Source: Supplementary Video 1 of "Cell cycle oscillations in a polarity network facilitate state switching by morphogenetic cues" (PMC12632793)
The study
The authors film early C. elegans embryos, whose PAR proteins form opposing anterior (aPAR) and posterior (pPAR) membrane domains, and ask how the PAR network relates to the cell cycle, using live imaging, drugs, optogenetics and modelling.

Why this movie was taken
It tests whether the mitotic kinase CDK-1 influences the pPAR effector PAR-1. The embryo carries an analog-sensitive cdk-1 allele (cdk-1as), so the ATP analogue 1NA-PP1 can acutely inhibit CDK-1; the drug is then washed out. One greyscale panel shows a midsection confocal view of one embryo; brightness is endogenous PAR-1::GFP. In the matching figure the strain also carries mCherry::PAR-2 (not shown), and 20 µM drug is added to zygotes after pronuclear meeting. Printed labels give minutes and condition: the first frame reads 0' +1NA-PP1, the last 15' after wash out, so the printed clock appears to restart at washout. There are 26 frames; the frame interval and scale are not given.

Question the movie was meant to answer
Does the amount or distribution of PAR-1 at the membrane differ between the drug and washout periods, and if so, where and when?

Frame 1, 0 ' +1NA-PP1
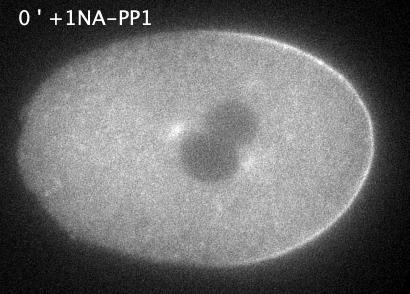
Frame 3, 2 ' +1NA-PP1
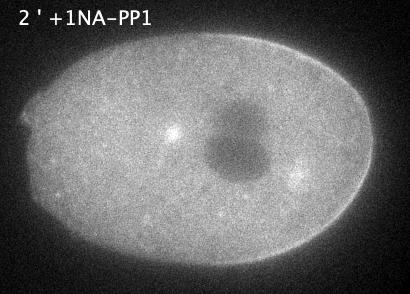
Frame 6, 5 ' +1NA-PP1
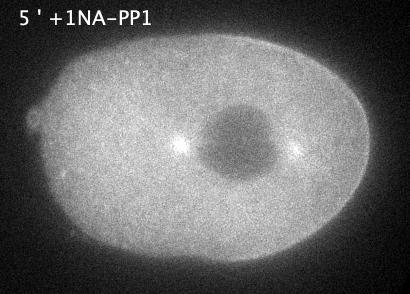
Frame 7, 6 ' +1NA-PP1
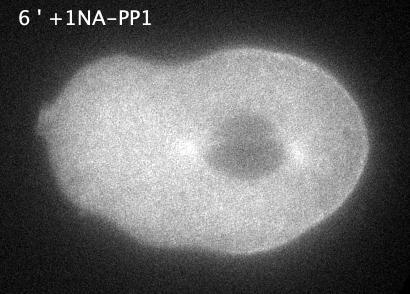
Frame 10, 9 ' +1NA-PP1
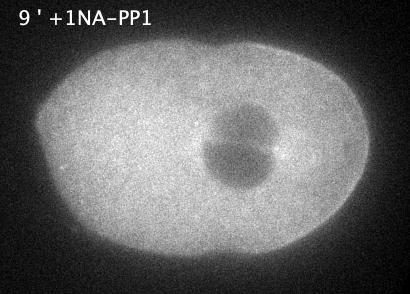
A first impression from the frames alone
PAR-1 occupancy falls and refills within a nearly fixed posterior territory as CDK-1 is inhibited and then released. Seen: the posterior rim fades from drug 1-2', is faint by 5-6' and stays faint until about washout 2'. It strengthens by washout 5-8' and is crisp at 15'. It always fades near mid-embryo, with no comparable anterior rim. Known: PKC-3 excludes PAR-1 from the anterior membrane, and PAR-1 exchanges with the cytoplasm. Inference: CDK-1 activity tunes how much PAR-1 is bound, while polarity cues set where. The cell cycle would then act as a gain control on a pPAR effector rather than moving the boundary. The reversal argues against simple bleaching.

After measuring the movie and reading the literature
PAR-1 fades and returns; its edge also moves
Blocking the cell-cycle kinase CDK-1 makes the polarity kinase PAR-1 leave the rear membrane of a worm embryo and washing the drug out brings it back, as the authors report; in this one embryo the edge of the PAR-1 territory was not fixed, because it pulled back around washout, more on one side than the other, and then spread out again.

The edge part of this finding could not be tested properly: there is one PAR-1 embryo, no PAR-6 or membrane marker in the movie, and no wild-type PAR-1 edge. Two of my own checks weaken it, and they are given below.

PAR-1 marks the rear membrane of the one-cell worm embryo, held out of the front by PKC-3. The first reader saw the rim fade under CDK-1 inhibition and refill after washout within a nearly fixed territory, and proposed that CDK-1 tunes how much PAR-1 binds rather than where.

The amount is right and is what the movie was made to show. Rim excess falls from 43 grey levels to near zero by 2 min after washout and is 38 at the end; the front never gains a rim. Bleaching cannot give the return. The paper reports it, plots it in seven cdk-1as embryos against five wild-type ones given the drug, and repeats it without PAR-3 and without PAR-3 and PAR-2.

The fixed territory is right only for the first ten frames. The edge stays at 0.42-0.46 of the half-perimeter while the rim loses more than half its height, moves to 0.36 just after washout, goes out to 0.49 and ends at 0.46. A rescaled starting profile does not reproduce this. At matched height, the lower edge is shorter during recovery in 5 of 5 frames, the upper in 3 of 5, and a fixed threshold shrinks the difference. The outline also jumps at washout, so a changed section is a serious rival.

Other movies agree in direction, one cdk-1as embryo each. CHIN-1 clusters return in a shorter domain at most matched counts, though late-drug frames overlap. The upper PAR-2 edge retracts in the cdk-1as embryo of Video 3 and not in the wild-type one, with actin and microtubules disrupted; this is visible in the paper's Fig. 2c images.

The likely reading, an inference at about even odds, is that the effectors leave first and anterior PARs then advance. The paper plots PAR-6 invasion (n=7 against n=6), but my raw PAR-6 ratio rose in both embryos, and PAR-2 asymmetry is unchanged in Fig. 2b. Smaller posterior domains with less pPAR are already known from dosage work (PMC11627365).

I rate the finding as already in the source paper. Its fixed-territory clause does not hold for this embryo, and edge hysteresis is a modest, unreplicated lead.

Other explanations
Bleaching: cannot give the return; about 2% as cause of the amount change.
Section change, tilt or rolling at the f10-11 medium exchange: would give unequal sides and an edge step, both seen; the flank/pole ratio had begun to fall at f10 (0.76 to 0.52). No marker to test it. About 30% as main cause of the edge shift; cannot explain the paper's n=7 amount change.
Ingression at mid-embryo (f6-13) masking the edge: the notch lies near the edge in f11-13 but is gone by f14-17, where the lower edge is still short; the PAR-2 edge retracts under latrunculin and nocodazole. About 12%.
Low-signal bias in the half-maximum: no inward bias in simulation, but the lag shrinks at fixed threshold. About 8%.
Off-target drug effect: excluded for amount by cdk-1(wt) + drug; untested for the PAR-1 edge.
Centrosomal sequestration: spd-5(RNAi) still shows the anaphase fall (n=2 per arm; caption); not tested under drug.

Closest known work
Nearest: PMC12632793, the source (opened): same strain type, drug and washout; reports amount, reversal and wild-type control. Left over: the order of edge and amount.
PMC11627365 (opened, passages): PAR-2 domain size falls progressively with PAR-2 depletion and PAR-6 expands modestly. Same: less pPAR, smaller domain. Differs: RNAi dosage, no CDK-1, no within-embryo reversal.
PMC4319824 (opened, passages): CDK-1 with CYB-2.1/2 promotes PAR-6 stabilisation; a cdk-1 allele suppresses par-2(RNAi) defects. Differs: steady-state genetics, no acute PAR-1 readout.
PMC11443572 (opened, passages): human MELK, a KA1-domain kinase, goes to the cortex when CDK1 is inhibited: same kind of control, opposite sign.
PMC6451319 (opened, passages): PKC-3 excludes PAR-1 from the anterior through T983 and PAR-2 enriches it posteriorly; passages read do not test CDK-1.
PMC9391946 (abstract only): analog-sensitive PKC-3 with the same drug.
What is left as new: at most a time order (thin first, retract later, re-expand), which follows from the source paper's model.

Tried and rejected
Per-side sigmoid fits traded plateau against edge; replaced by half-maximum edges with a simulated null and three indices. The first PAR-2 measure mixed unequal sides, and the lower contour picked up the printed label; only the upper edge at fixed thresholds is kept. Raw PAR-6 posterior/anterior ratio did not separate cdk-1as from wild type; reported as adverse. Lasting overshoot of the PAR-1 edge: dropped, since in pixels f26 (201) equals the start (203). A claim of equal lag on both sides: dropped after a check. CHIN-1 frames with fewer than 15 clusters are not used for matching. Brighter anterior cytoplasm in f11-17 was not pursued; uneven illumination or tilt is not excluded, and tilt would also affect the edge.

